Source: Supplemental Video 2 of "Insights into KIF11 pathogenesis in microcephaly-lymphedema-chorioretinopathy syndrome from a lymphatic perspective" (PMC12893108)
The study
The authors ask how KIF11, which encodes the mitotic kinesin EG5, relates to the lymphatic system. Among other approaches, they block EG5 in cultured primary human dermal lymphatic endothelial cells (LECs) with the inhibitor ispinesib.

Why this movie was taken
It belongs to a wound healing assay with single-cell tracking, comparing 0.01% DMSO (control) with 50 nM ispinesib. The supplement lists DMSO first and ispinesib second, so this is probably the ispinesib movie, but no label in the frames confirms it. Single panel, label-free phase-contrast high-content imaging: background black, LECs white, no fluorescent marker. The supplement states one image every 10 min for 15 h; the printed clock instead runs from 00:00:00 to 23:12:00, apparently h:min:s, or about 6 min per distinct frame. Many file frames are repeats. Scale bar 200 µm.

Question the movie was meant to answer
How do the LECs on either side of the cell-free gap behave over time, and does this differ between the control and EG5-inhibited conditions?

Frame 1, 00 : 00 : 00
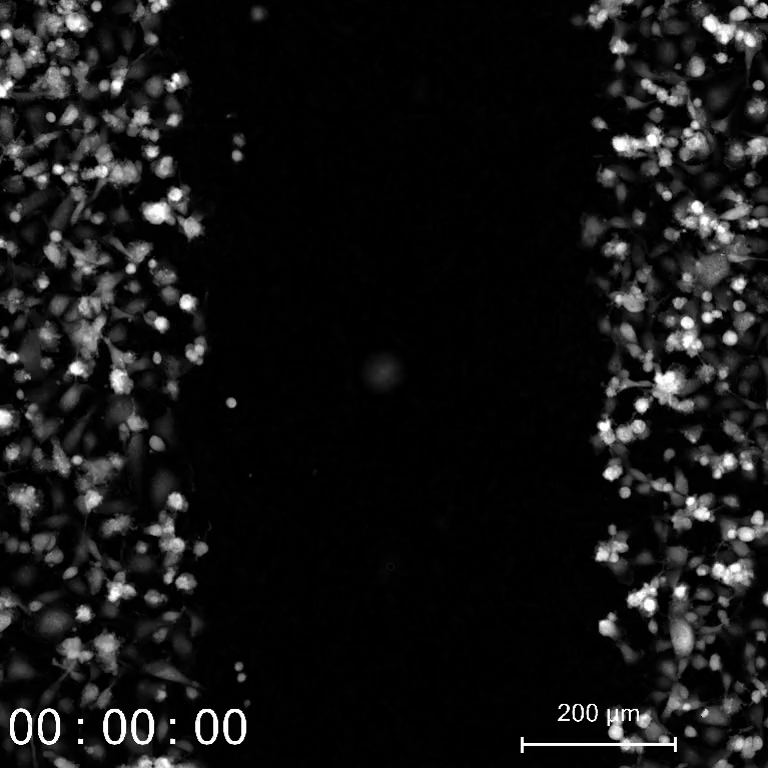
Primary human lymphatic endothelial cells face each other across a cell-free gap about 500 µm wide, whose nearly straight margins suggest a culture insert rather than a scratch. In other work, LECs given a free edge extend actin-driven lamellipodia, grip the substrate through integrins and polarise their microtubules toward the space, while VE-cadherin junctions couple followers to leaders. EG5, the KIF11 product, is a tetrameric motor that slides antiparallel microtubules apart; dividing cells need it to separate their spindle poles, and in some cell types it also influences interphase microtubules and migration. Ispinesib blocks its motor activity, so the assay asks whether LECs can still advance, although lost proliferation or survival could also slow closure.

At the start, neither margin has invaded the gap; only a few isolated round cells or fragments lie inside it. The populations are dense but not a smooth cobblestone sheet: flat, spindle-shaped and branched cells, dim because they are thin, lie among many thick, bright, rounded cells, some knobbly and clustered. The rounded cells could be mitotically arrested, blebbing and dying, or poorly attached; one label-free frame cannot distinguish these. The companion movie of the other condition also starts with many rounded cells, so their abundance says more about shared handling than about EG5.

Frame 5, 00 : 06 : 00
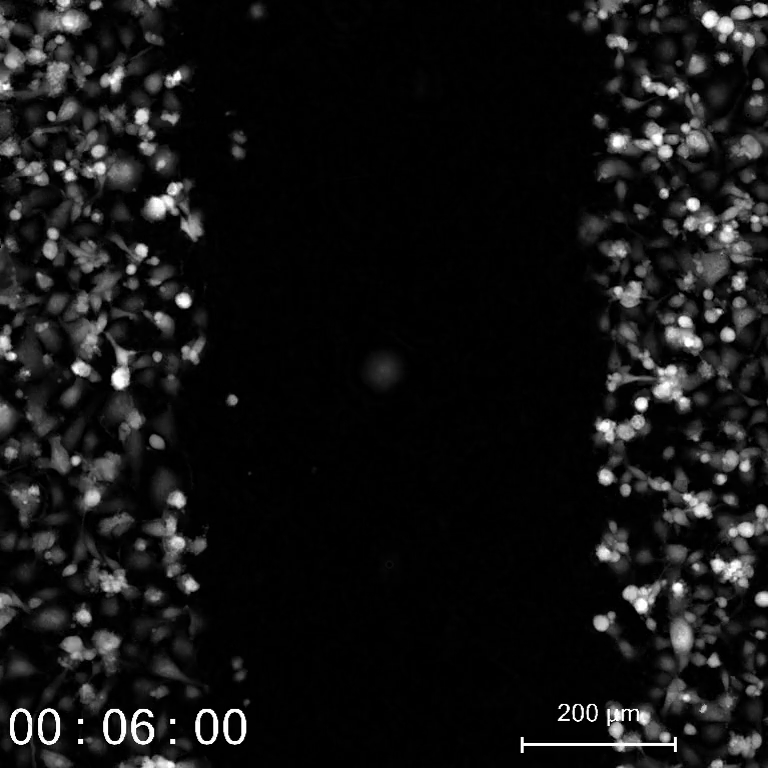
The LECs are reshaping their surfaces much faster than they are moving into the gap. Neither margin has clearly advanced, yet within one imaging interval (6 min by the clock, 10 min by the supplement) several knobbly cells have become smoother and rounder, including one at each edge, while some clustered cells have changed outline or pulled into different contours.

Change at this speed points to the actomyosin cortex and adhesion rather than division. In other cells, blebs swell where the membrane lifts off the cortex and retract within a minute or two as actin and myosin reassemble beneath it, so many cycles could pass unseen between frames. The smoothing suggests that at least some knobbly cells were actively remodelling rather than inert remains, but mitotic, poorly attached and early dying cells can all do this. Because many cells look smoother together, a focus difference may contribute. The interval is too short to judge closure or any EG5 effect.

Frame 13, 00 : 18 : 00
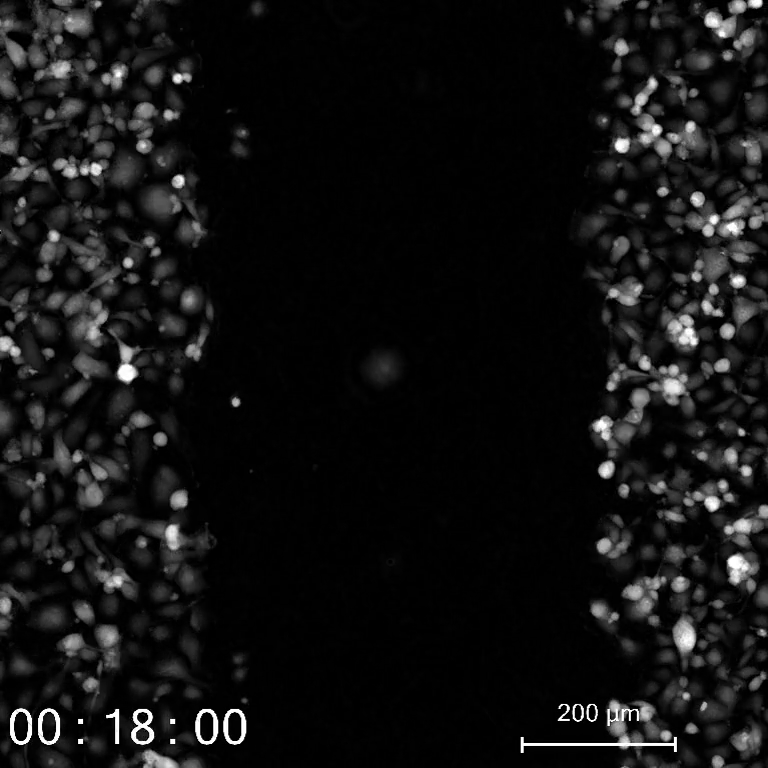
Many of the rounded LECs are now flattening onto the substrate, so the margins fill in before they advance. Next to the gap, a thick, bright cell about 30 µm across becomes a dim disc roughly 50 µm wide within one interval and then holds that shape. A second round cell farther along the same edge dims and widens more gradually. Neighbouring cells stay compact and bright, so a focus shift alone does not explain this.

Such rapid thinning probably reflects relaxing cortical tension while integrin adhesions and actin-driven protrusion spread the cell. Neither cell visibly splits in two, and many cells flatten together, which suggests recovery from handling, such as insert removal or a medium change, more than mitotic exit. Slippage from an EG5-dependent arrest remains possible for individual cells, but no spindle or DNA marker can show it.

Thin, elongated cells now line parts of one edge, yet the gap is essentially as wide as before.

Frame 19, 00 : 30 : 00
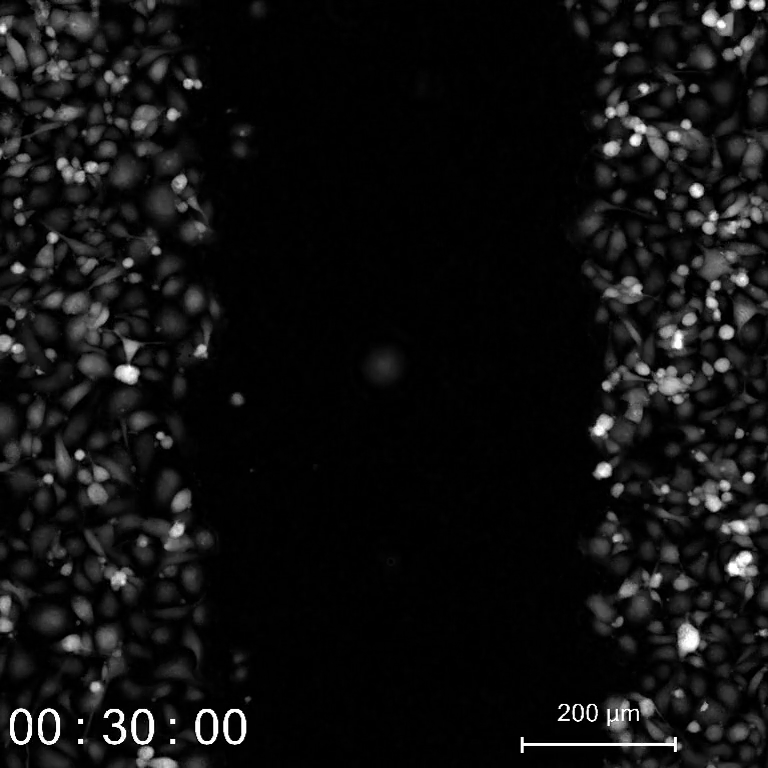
The LECs are still settling and spreading, and round cells are now leaving their clusters to join the flat layer. Just behind one margin, a rosette of about seven bright, rounded cells loosens: several of its members dim and blend into the layer within one interval, while two or three stay compact. Substrate adhesion and actin-driven spreading are probably winning over cortical tension and cell-cell cohesion, though some cells may only have shifted within the pile.

A small isolated cell in the gap also widens and dims, so this change does not need contact with neighbours. The response is not uniform, however: a large, bright spindle-shaped cell deeper in the layer shortens and rounds up, perhaps by retracting its tail or entering mitosis.

At the margins, more rounded cells flatten and elongated cells fan out behind a broad, thin edge cell, but the gap stays close to 500 µm wide. Blood-vessel endothelial cells given a much higher ispinesib dose (5 µM) adhere and spread poorly (PMC3926828), so the vigorous spreading here leans slightly toward intact EG5 function, but weakly, because 50 nM may not have that effect.

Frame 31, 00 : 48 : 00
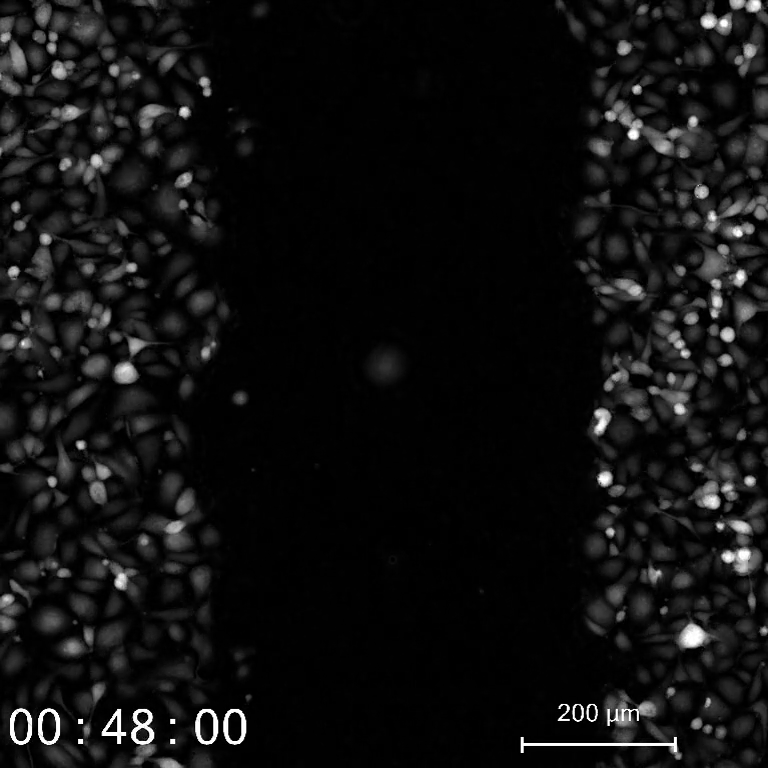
The LECs are still integrating their piled-up cells into the flat layer, and this is producing a more continuous sheet rather than wound closure. Behind one margin, a rosette of rounded cells gradually loses its raised outline as its members lengthen and dim. A compact clump beside it opens into a short row of separate round cells, probably as adhesion to the substrate wins over cohesion; fragmentation of dying cells is less likely but cannot be excluded.

Two thick cells at this edge resist spreading. One bends into a comma shape while the other stays round and shifts about 10 µm along the margin, so both remain mechanically active or loosely held. The large cell that had rounded deeper in the layer now has pointed corners, suggesting renewed or retained attachments; that weakens the case for mitotic entry, although mitotic cells also keep retraction fibres.

The opposite margin fills in slightly, but the gap remains close to 500 µm, with no evident collective advance and still no readout of EG5 inhibition.

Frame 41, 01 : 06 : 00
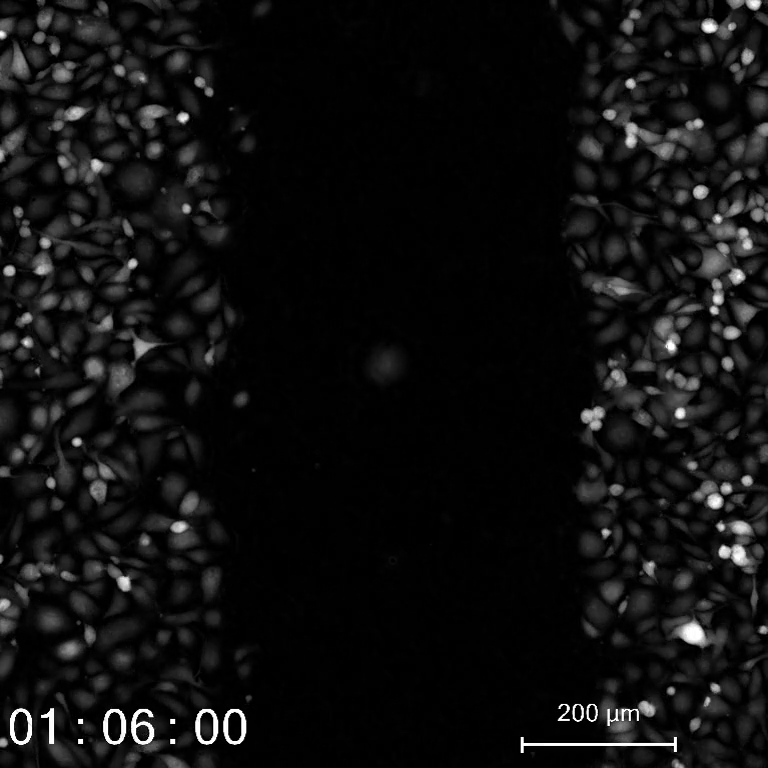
The late-spreading LECs are now flattening, and the first hint of outward movement appears at the margins. The round edge cell that had resisted spreading thins within about 12 min into a dim disc roughly 35 µm wide, and a large, thick cell behind the opposite margin does the same. Their resistance was therefore only a delay, probably until integrin adhesion and actin-driven spreading overcame cortical tension.

The neighbouring comma-shaped body instead becomes a knobbly trefoil, then three distinct round lobes about 15 µm wide. My earlier reading of one bending cell may be wrong: this could be a small clump loosening. Apoptotic fragmentation or a multipolar division is also possible, but without a DNA or spindle marker none can be assigned, or tied to EG5.

Several edge cells on both sides shift about 5-13 µm into the gap, toward each other, so stage drift is not the cause. The gap is now roughly 450-475 µm wide, and this small advance could still be spreading rather than sustained migration.

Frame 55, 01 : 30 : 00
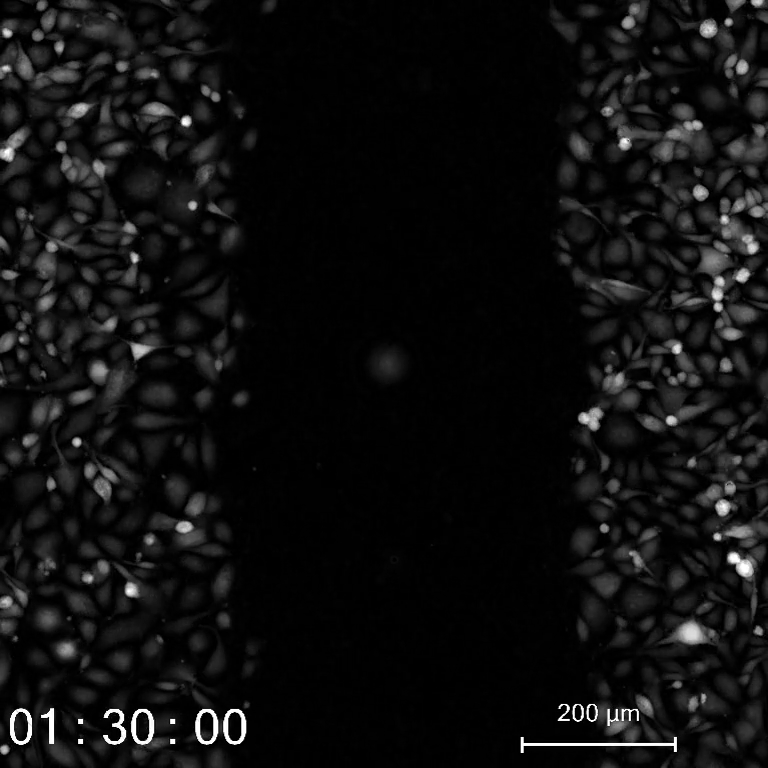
The LECs at both margins are now advancing, most likely turning spreading into early migration. Over these 24 clock minutes, many edge cells on both sides shift about 10-20 µm into the gap while debris there barely moves. Because the sides move toward each other, stage drift cannot explain it. Much of the front moves together, probably through lamellipodial traction at the edge plus pressure or junctional pull from the dense layer behind; the thin protrusions are not resolved. The gap is now roughly 420-450 µm.

The three lobes at the edge draw into one knobbly body by 01:18, then separate again by 01:30. Such reversibility argues against completed multipolar division and favours a contractile clump or one strongly blebbing cell, possibly dying. Deeper in the layer, a large bright cell dims and extends tapered arms, so it is re-spreading.

This advance does not identify the treatment: EG5-inhibited interphase cells might still migrate.

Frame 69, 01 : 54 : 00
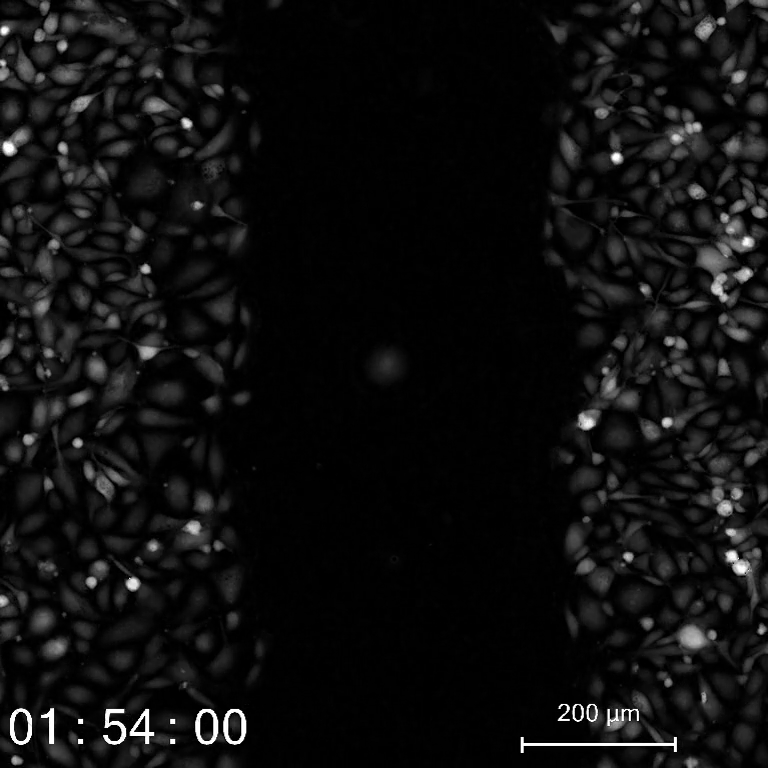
The LEC sheets keep advancing at a similar pace, which strengthens the case for migration over simple spreading. Much of each front moves another 8-15 µm into the gap, now about 385-445 µm wide, but unevenly: one stretch bulges forward while the edge around the knobbly body lags. At the bulge, an edge cell's outer tip moves outward while its two thin rear processes lengthen and stay anchored deeper in the layer. Front traction is probably outpacing rear detachment, which in other endothelial cells depends on RhoA-driven myosin contraction. Just behind, a thick spindle-shaped cell flattens within about 12 min.

The three lobes draw together again and remain one body, which still favours a contractile clump or blebbing cell.

Deeper in the layer, one round cell enlarges, then becomes two touching round bodies by 01:42 that separate by 01:54. This could be cytokinesis; overlapping cells parting is equally possible. A true bipolar division would argue against complete EG5 block in that cell.

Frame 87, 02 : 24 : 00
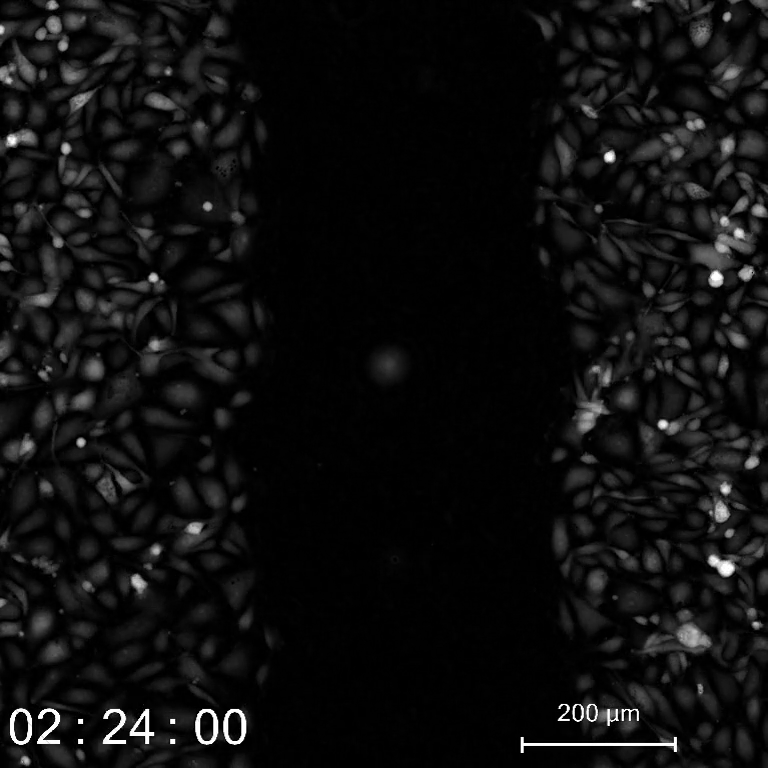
The LECs keep advancing as a sheet, and the clump at the lagging edge is now spreading. Its compact, bright, knobbly body starts to loosen by about 02:06, thins quickly from 02:12 to 02:18, and by 02:24 is a dim fan of overlapping, elongated cell bodies. Substrate adhesion has probably overcome contractility and cohesion there. Such flattening makes my dying-cell alternative less likely and favours a clump of live cells, although cells beneath it may contribute to the fan.

Both fronts gain roughly another 8-15 µm, leaving a gap of about 370-420 µm. Several round cells well behind the margins also shift about 5-13 µm gapward from opposite sides, so movement reaches into the layer, probably through junctional coupling or crowding pressure.

Some of these cells stay smooth and round while others flatten. Persistent rounding would suit mitotic arrest under EG5 block, but 30 min also fits ordinary mitosis or weak attachment.

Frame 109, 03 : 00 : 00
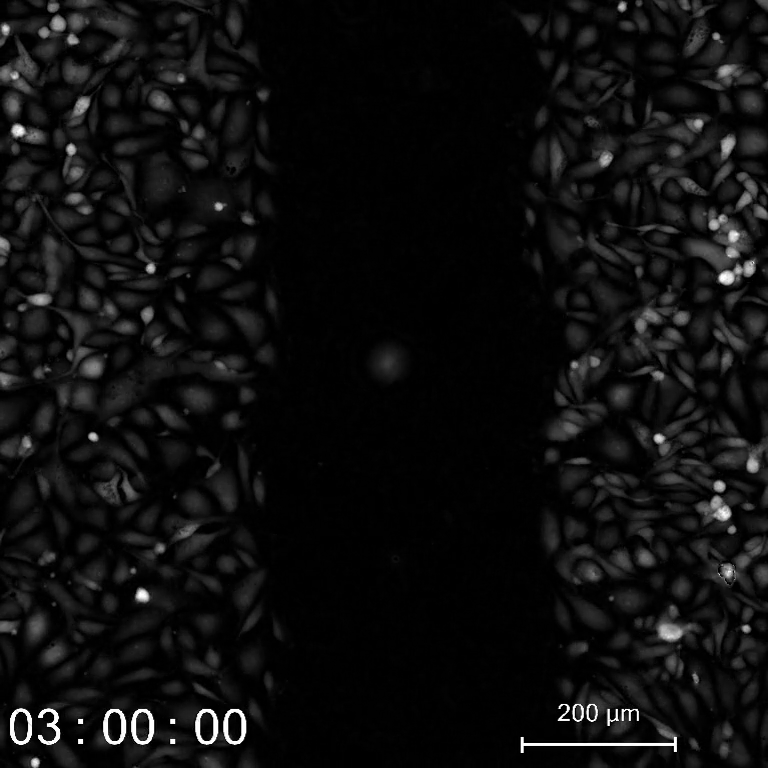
The LECs keep advancing as coupled sheets, and the formerly lagging edge is catching up. Its bright fan disperses, mainly after about 02:36, into dimmer, elongated or oval cells that carry this stretch some 25-35 µm gapward, while other stretches gain roughly 10-20 µm. This supports live cells unpacking from a clump and regaining traction. The gap is now about 330-385 µm. Small round cells deep in the opposite layer also move about 15 µm gapward, consistent with junctional pull, crowding pressure or passive carriage by cells beneath.

Spreading is not one-way: a large bright cell or clump behind the margin moves nearly 30 µm gapward while drawing into a compact body, probably through actomyosin contraction and rear release.

Deeper still, a bright, round, paired body suddenly becomes a dimmer, irregular body between 02:54 and 03:00. Blebbing, death or partial detachment are possible; its dark, broken rim may be a phase-reconstruction artefact. Several other cells stay round throughout, but this remains too brief to diagnose EG5-dependent arrest.

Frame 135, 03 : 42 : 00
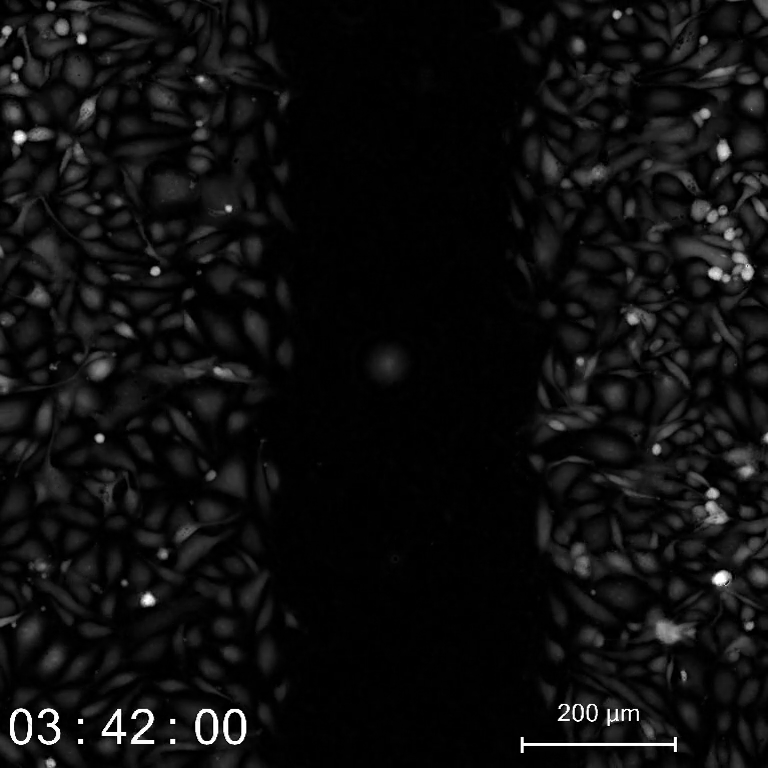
The LECs keep migrating as sheets from both margins, and at least one cell now looks as if it divides. Most edge cells move roughly 10-25 µm gapward, leaving about 290-340 µm between the fronts. Neighbours largely keep their order, which fits continued junctional coupling and traction.

In the layer with the lagging stretch, a round cell about 17 µm wide at 03:12 becomes two smaller touching bodies by 03:18; by 03:24 both have dimmed into the flat layer. This sequence fits bipolar cytokinesis followed by daughter spreading, more strongly than the earlier candidate, though overlapping cells remain possible. If real, that cell had enough EG5 activity to separate its spindle poles, arguing against complete block or favouring control conditions; one event cannot settle the treatment.

Closer to the edge, one of two round cells elongates around 03:36 while its partner stays compact.

The broken-rimmed body appears bright and smooth again by 03:42, so my suggestion of death at 03:00 is weakened: the rim is probably a phase-reconstruction artefact of a thick cell.

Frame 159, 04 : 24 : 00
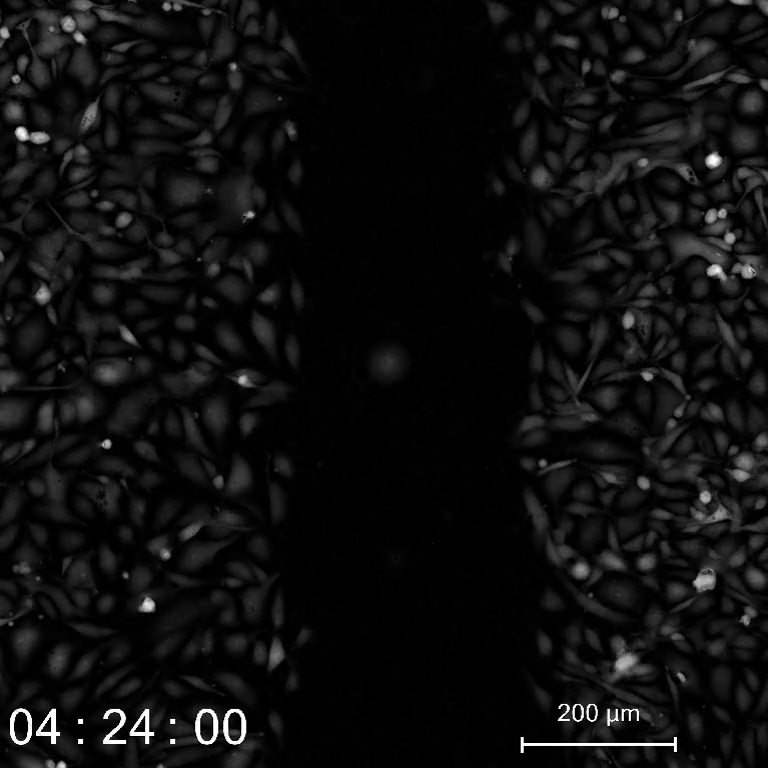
The LECs keep closing the gap as two coupled sheets. Most of each front gains another 10-25 µm, leaving roughly 245-310 µm, with no clear slowing. Migration without a break in the fronts suggests that traction and junctional coupling still keep pace.

On top of this steady advance, thick cells behave individually. A bright, star-shaped cell or clump deep in the formerly lagging side barely moves until 04:00, then loses its broad fringe, compacts and shifts about 65 µm obliquely toward the gap by 04:24. That outpaces its neighbours, so it is probably releasing adhesions and contracting or crawling over the layer rather than being carried.

Nearer the edge, one cell becomes smooth and round by 04:00 and stays so. This fits mitotic entry, but 24 min is too short to call EG5-dependent arrest.

The broken-rimmed body becomes two-lobed by 04:00, then irregular, so my artefact-only reading at 03:42 was too narrow: vigorous blebbing, dying or two adherent cells remain possible.

